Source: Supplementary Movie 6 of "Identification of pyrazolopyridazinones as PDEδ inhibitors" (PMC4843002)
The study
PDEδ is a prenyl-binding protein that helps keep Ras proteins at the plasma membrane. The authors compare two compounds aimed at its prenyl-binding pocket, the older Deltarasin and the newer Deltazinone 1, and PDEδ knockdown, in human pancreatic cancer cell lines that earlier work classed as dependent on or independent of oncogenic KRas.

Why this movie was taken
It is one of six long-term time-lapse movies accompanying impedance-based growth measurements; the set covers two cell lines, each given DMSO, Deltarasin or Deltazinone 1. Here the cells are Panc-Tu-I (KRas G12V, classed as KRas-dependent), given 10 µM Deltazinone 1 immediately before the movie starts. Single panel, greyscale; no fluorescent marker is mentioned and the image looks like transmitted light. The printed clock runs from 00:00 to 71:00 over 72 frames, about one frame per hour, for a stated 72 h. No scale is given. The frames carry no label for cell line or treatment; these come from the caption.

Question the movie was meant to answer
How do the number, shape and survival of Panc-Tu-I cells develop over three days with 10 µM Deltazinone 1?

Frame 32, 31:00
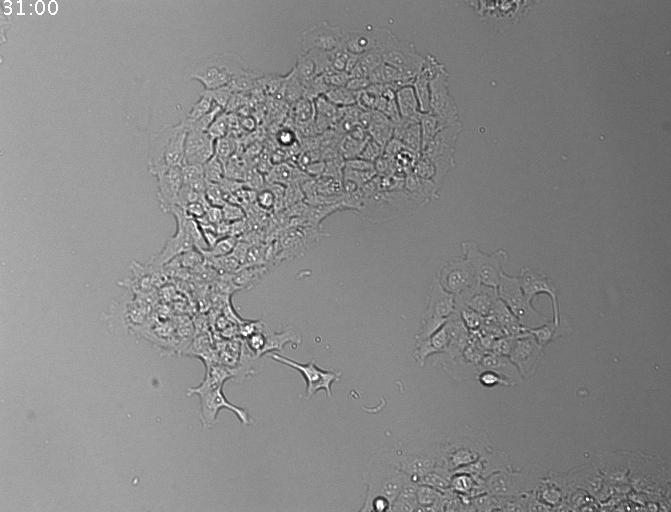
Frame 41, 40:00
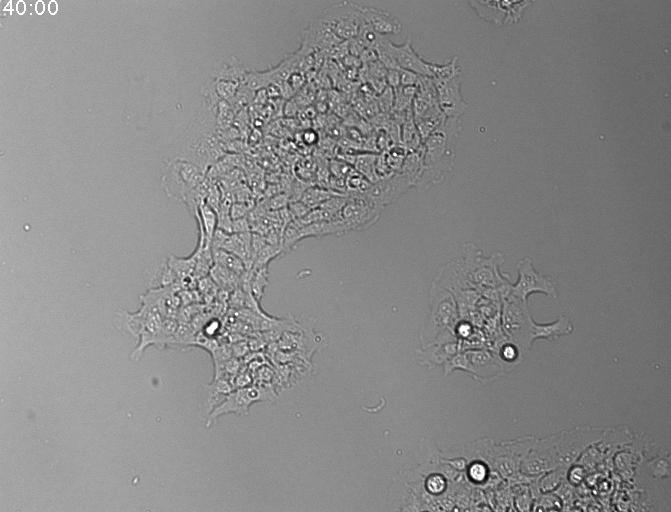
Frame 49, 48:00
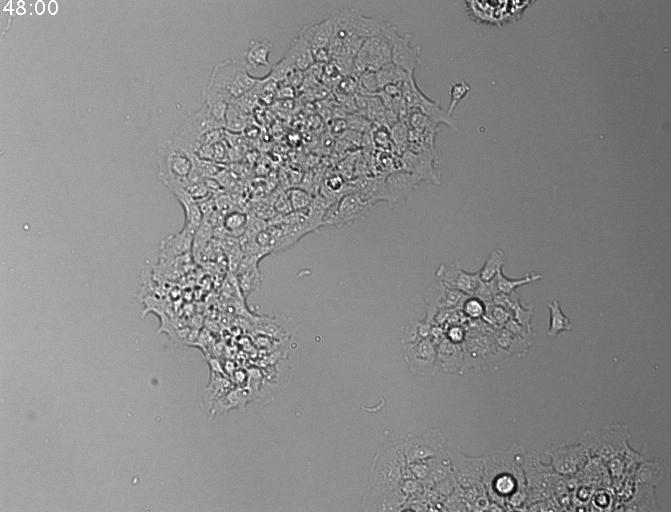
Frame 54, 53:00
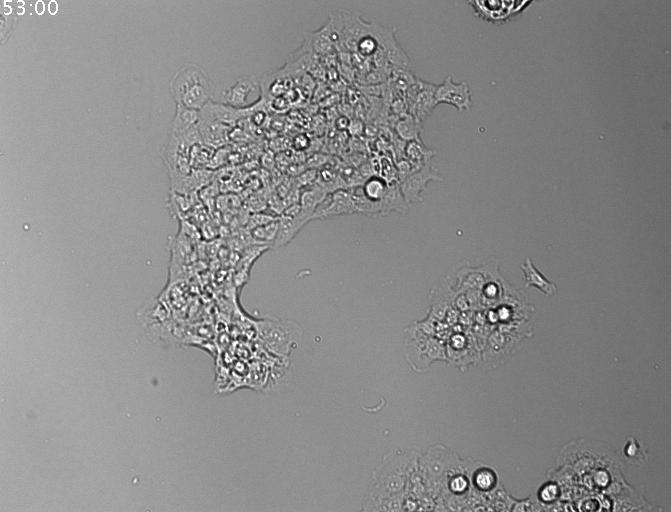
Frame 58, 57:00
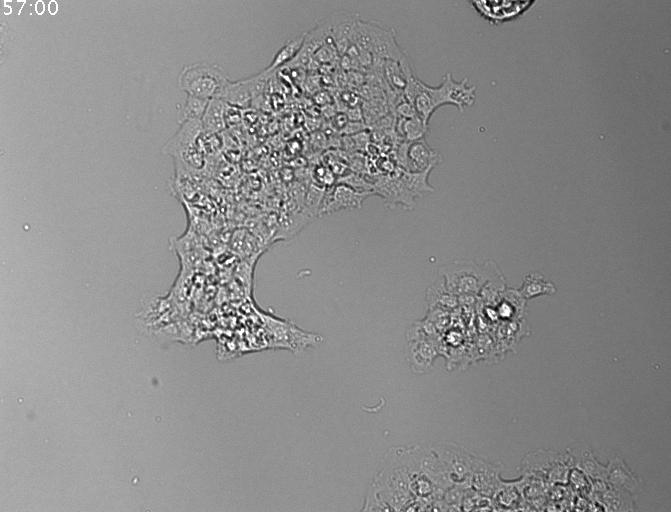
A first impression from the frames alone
A cell that dies around 25-27 h may stay in the epithelium for about 40 h before its remains, or the cell holding them, are expelled. Seen in frames: a cell round since about 13:00 breaks into granules after 25:00. In the sampled frames a dark-rimmed cluster then occupies nearly the same tissue position at 28-34, 36-48 and 52-66 h. It compacts and sits outside the edge by 69-71 h. The notes treated the early death and the late extrusion as separate events; continuity of position suggests they may be one history. Earlier granular debris (07:00) disappeared by 13:00, so corpse handling appears to differ within one sheet. Established knowledge: epithelial cells can engulf apoptotic neighbours, and dying cells are normally extruded quickly. Inference: a neighbour may have engulfed the corpse, digested it poorly (the rounded compartments would be phagosomes) and later been extruded itself. Entosis, or a new death at the same place, are alternatives.

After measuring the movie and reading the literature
Dead cell's remains may linger in a sheet
In one drug-treated pancreatic cancer cell island, fragments of one cell that broke up at about 26 hours were followed for about 10 hours, and a larger vesicle cluster later sat at the same place until part of that region was pushed out at 67-69 hours, but the movie does not show that these are the same remains.

First, what fails. The 40-h single history is not shown for the one event on which it rests. Its independent position test went against it: flow in the surrounding tissue misses the late patch by 24-36 px. The labels that would decide it do not exist for this movie.

What is seen: a cell at the right of the large island rounds at 12-13 h, stays round for about 13 h and breaks into bright beads by 27 h; one bead was there before. The beads gather and by 35 h form a dark-rimmed body beside a nucleus-like outline. Some debris therefore stays about 10 h, although matching scores in the first hours are low. Whether it lies in a neighbour or on top is untested.

From 36 to 44 h the patch barely exceeds the sheet background; then its dark area grows from about 265 to about 400 px, as about ten vesicles. Flow that includes the patch links debris to patch within 5 px forward and 3 px backward, but partly follows the patch itself. A digested corpse should shrink, and the whole island coarsens (dark fraction 0.068 to 0.165 from frame 4 to 72; DMSO 0.057 to 0.087), so at least some vesicles are probably new. At 67-69 h a blebbing body leaves the margin, but granules of the upper part remain.

How usual is it? Of three break-ups followed in this movie, two cleared to nothing or small beads within about 3-6 h, one left debris for 10 h or more. A further round body stayed about 55 h and faded without visible expulsion. So bodies can stay long in this island, but none other was seen held and then expelled. In DMSO one vesicle cluster appears around 47-49 h in a flat cell and lasts at least 22 h; no corpse is seen at its place, though debris lies nearby. Such clusters are thus not unique to the drug.

The paper reports cell death and impedance curves only. The nearest opened work describes entotic debris lasting over 24 h and vacuoles outlasting an engulfed cell. What is left as new is only the possibility of late host extrusion.

The two-phase account fits best (about 0.55): retained debris, then a vesicle-filled region and a late death there. Mixed membrane labels and a pH-sensitive corpse dye at 5-10 min intervals would decide: if vesicles growing after 43 h carry corpse label, one history is favoured; if not, new vacuolation.

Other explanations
1) One corpse engulfed at about 27 h, held for about 40 h, expelled with its host (first reader). For: position; nucleus-like outline at frame 36; an intact round body in the same island does stay about 55 h, so such residence is possible. Against: ring-only flow, near-background signal then growth, incomplete expulsion, the long-lived round body was not seen expelled, and 2 of 3 break-ups cleared within about 3-6 h. About 0.15.
2) Wholly independent vesicle formation (stress vacuolation, autophagy, macropinocytosis). For: sheet-wide granularity, DMSO cluster, ring-only flow miss. Against: coincidence of place. About 0.25.
3) Entosis of a living cell. Against: the cell is round for about 13 h and fragments without a visible entotic vacuole. About 0.05.
4) Loose debris on top of the sheet, in the early phase. For: single focal plane, no label, ring flow does not carry it. Against: low contrast beside a nucleus-like outline by frame 36. Not excluded, about 0.35 for that phase; compatible with 2 and with the two-phase account.
5) Mitotic arrest with slippage instead of death at frame 27: only small beads remain where a round cell stood, but a re-spread cell cannot be excluded. About 0.1; early phase only.
6) Drift or repeated frames: excluded.

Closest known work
Nearest opened: PMC5624876 (passages), hourly time-lapse of entosis in MCF7 and A431. Inner cell degraded in 9 of 13, exited in 4 of 13; stages of about 1, 7, 3, 3 and >24 h; host flattens while debris is visible. Same: remains lasting more than 24 h in an epithelial cancer culture. Differs: a live cell invades, clear cell-in-cell images; late host extrusion not in the passages read. Left as new here: only the untested possibility that a host is extruded long after taking up a corpse.
PMC10669708 (passages): doxorubicin-treated MCF7 engulf neighbours; vacuole persists 12-15 h, shrinks over 15 more; host survives. Differs: one huge vacuole.
PMC6695441 (passages): non-professional phagocytosis in 21 normal lines; no long-term fate in the passages read.
PMC5833846 (passages): Deltarasin induces autophagy in lung cancer lines, a lead for new vesicles; different compound and cells.
Not opened: PMC9632905 (senescent tumour cell engulfment), PMC7452867 (entosis in pancreatic cancer tissue), PMC3485219 (apoptotic-cell phagosome maturation).

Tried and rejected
Template matching of the patch: scores mostly 0.3-0.6, with jumps of 14 px or more from the hand track at frames 48, 51, 53, 56, 60, 63, 66 and 67; proves nothing about identity. Dark-area percentile as a marker: near background at frames 37-45. Ring-only flow as an independent track: failed, 24-36 px off. Automatic tracks of round bodies of 5 h or more: 21 in drug, 6 in DMSO; these include broken tracks, clusters and bodies in shrinking islands, and one DMSO movie is the only control, so no drug effect on clearance is claimed. A DMSO track of 24 h (frames 41-64) lies in a crowded group and may switch between bodies; not used. Drift and repeated frames excluded.

